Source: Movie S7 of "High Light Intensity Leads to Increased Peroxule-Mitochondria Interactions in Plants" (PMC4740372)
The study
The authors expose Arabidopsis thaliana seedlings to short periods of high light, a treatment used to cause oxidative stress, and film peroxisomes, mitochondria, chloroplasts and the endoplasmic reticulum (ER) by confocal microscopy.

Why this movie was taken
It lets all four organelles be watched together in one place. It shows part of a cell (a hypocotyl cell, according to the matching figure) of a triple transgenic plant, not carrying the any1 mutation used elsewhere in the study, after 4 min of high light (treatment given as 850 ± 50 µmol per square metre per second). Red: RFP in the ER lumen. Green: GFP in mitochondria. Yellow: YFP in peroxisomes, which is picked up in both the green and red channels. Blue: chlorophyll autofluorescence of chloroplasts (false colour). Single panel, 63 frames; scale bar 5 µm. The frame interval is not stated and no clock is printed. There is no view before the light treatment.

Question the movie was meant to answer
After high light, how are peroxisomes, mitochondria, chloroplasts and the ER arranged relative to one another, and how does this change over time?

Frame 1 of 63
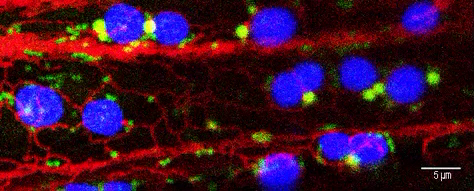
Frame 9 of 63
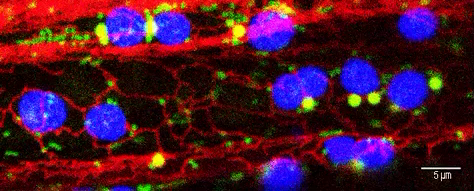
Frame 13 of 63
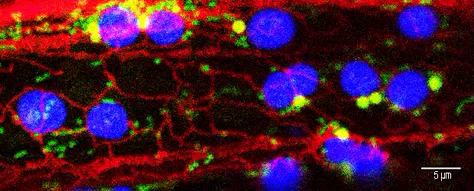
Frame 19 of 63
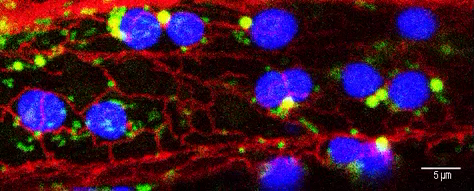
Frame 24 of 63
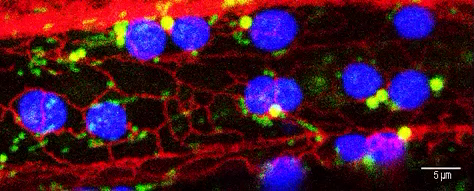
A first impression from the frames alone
Long-lived peroxisomes favour the junctions between chloroplasts. All four pairs have a peroxisome at the meeting place for most of the movie: one between the upper two, one in the central notch, two between the right-hand two, and a dim one in the lower notch until it fades near frame 48. The two left-hand single chloroplasts have only passing peroxisomes, and the bottom single one has no clear lasting one. The third upper chloroplast is an exception, with a lasting peroxisome on a free edge. A junction touches two envelopes, so it could double the adhesion, trap bodies geometrically, or give one peroxisome exchange with two chloroplasts. The sample is one cell.

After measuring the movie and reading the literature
Peroxisomes often lodge where chloroplasts meet
In one light-stressed plant cell, 4 of 8 peroxisome bodies that stayed on chloroplasts sat where two chloroplasts, or two lobes of one, meet; three on free edges lasted as long as they could be followed, so no stronger holding at junctions was shown.

Two tests this claim needs were not run: a passive packing model, and dwell in many cells under low and high light. The movie holds one cell and no view before treatment.

Peroxisomes stick to chloroplasts, more so in light. The claim here is that lasting ones favour places where two chloroplasts meet. In this cell 4 of 8 lasting bodies do. One bridges the upper pair in all 54 frames scored, one sits in the central notch in all 63 and follows it as the pair turns, and a dim one lies in the lower notch until about frame 48. At the right-hand pair only one of two touching peroxisomes bridges, firmly from about frame 15; the other's centre stays about 2 µm from the second chloroplast.

The first reader listed one free-edge exception. I find three lasting free-edge sites: 63/63, 54/54 and 63/63 frames. Both classes last as long as they can be followed, so longer holding at junctions is not shown.

Half is more than uniform scatter would give: junctions are about 3-10% of the contact band, and the binomial probability is 0.002-0.005 at 8-10%, rising to 0.11 at 25%. But the pattern was chosen after viewing and bodies are not independent. Two of the four 'pairs' show no chlorophyll dip between lobes, so they may be overlapping or dividing plastids; saturation prevents a decision. At clearly separate chloroplasts only 2 of 8 bodies bridge, which chance could give.

The cause is untested. Passive capture is plausible: at frames 56-58 a free-edge peroxisome is carried by its own chloroplast into the upper recess, though it is not resolved there at frame 59. Against pure passivity, one right-pair body moved off and returned.

No other movie confirms the pattern by the same measure (0 of 5). In Movie S3 a peroxisome keeps near a recess by eye while the next notch is empty, but 16 of 17 printed frames miss the distance rule, which was not rescaled. In Movie S2 three peroxisomes stay on an isolated chloroplast, so junctions are not needed for lasting attachment.

The source paper reports clustering, not junction preference, yet its Fig 3 shows peroxisomes between chloroplasts, including before high light. PMC9632854 and PMC9802074 cover light-dependent proximity and confinement. What is left as new is one cell's count. Known adhesion plus geometry is most likely.

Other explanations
1. Chance plus selection of a striking field, about 15%. For: one cell, named after viewing; P rises to 0.11 with wide junctions; only 2 of 8 bodies bridge clearly separate chloroplasts. Against: P is 0.002-0.005 at shares of 8-10%.

2. Doubled adhesion or preferred exchange with two chloroplasts, about 8%. For: one right-pair body has d1 and d2 both about 6 px for over 45 frames; P4 follows its notch. Against: no longer dwell than on free edges; a second body touching it does not bridge; two of four 'pairs' may not be two chloroplasts.

3. Central and lower 'pairs' are one dividing or dumbbell chloroplast, or overlapping plastids, with the peroxisome at the constriction, about 10% as main cause. For: no chlorophyll dip (0.96-1.00) against 0.09-0.23 in the true pairs; centre distance in the central pair 26-27 px throughout. Against: 18-35% of central-pair lobe pixels are at display maximum and optical overlap would fill the dip; the separate pairs also keep nearly constant distance, so rigidity does not discriminate. An ER strand over the cleft does not decide, since a single chloroplast carries one.

4. ER strand anchoring the peroxisome, about 2%. The central strand leads to it. Not tested.

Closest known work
Nearest opened: PMC9632854 (passages). Peroxisome-chloroplast distance in Arabidopsis mesophyll, guard and stem cells, closer in light. Same: light-related proximity measured from the chloroplast surface. Differs: nearest-chloroplast distance, no junction against free-edge score in the passages read.
PMC9802074 (passages). 3D electron microscopy: contact area grows in light; organelle placement is 'spatially restricted by chloroplasts and vacuoles', not light-dependent. Same: confinement beside chloroplasts. Differs: no chloroplast-chloroplast junction score in the passages read.
PMC4740372 (source, opened): the arrangement is visible in Fig 3A, a and C.
Left as new: only the count of junction against free-edge lasting bodies, 4 of 8 in one cell.
Oikawa et al. 2015 and Gao et al. 2016 are cited in these papers; not opened. PMC13012880 and PMC13297881 appeared in searches; not opened. Older electron microscopy of microbodies pressed between chloroplasts is from memory and untested.

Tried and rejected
A whole-field peroxisome detector gave many false detections from ER streams and mitochondria and was not used for statistics. The first tracker merged the two right-pair bodies, so its 49/63 and 55/63 were discarded and the window was re-tracked. P2 and P3 tracks after frame 54 were discarded. A dim body under the right-most chloroplast was not counted because its track switched to a neighbour. The neck-dip test for dividing plastids was inconclusive. The S3 distance measurement did not meet the main-movie rule in 16 of 17 printed frames. Not run: packing simulation; dwell comparison in many cells; low-light comparison.

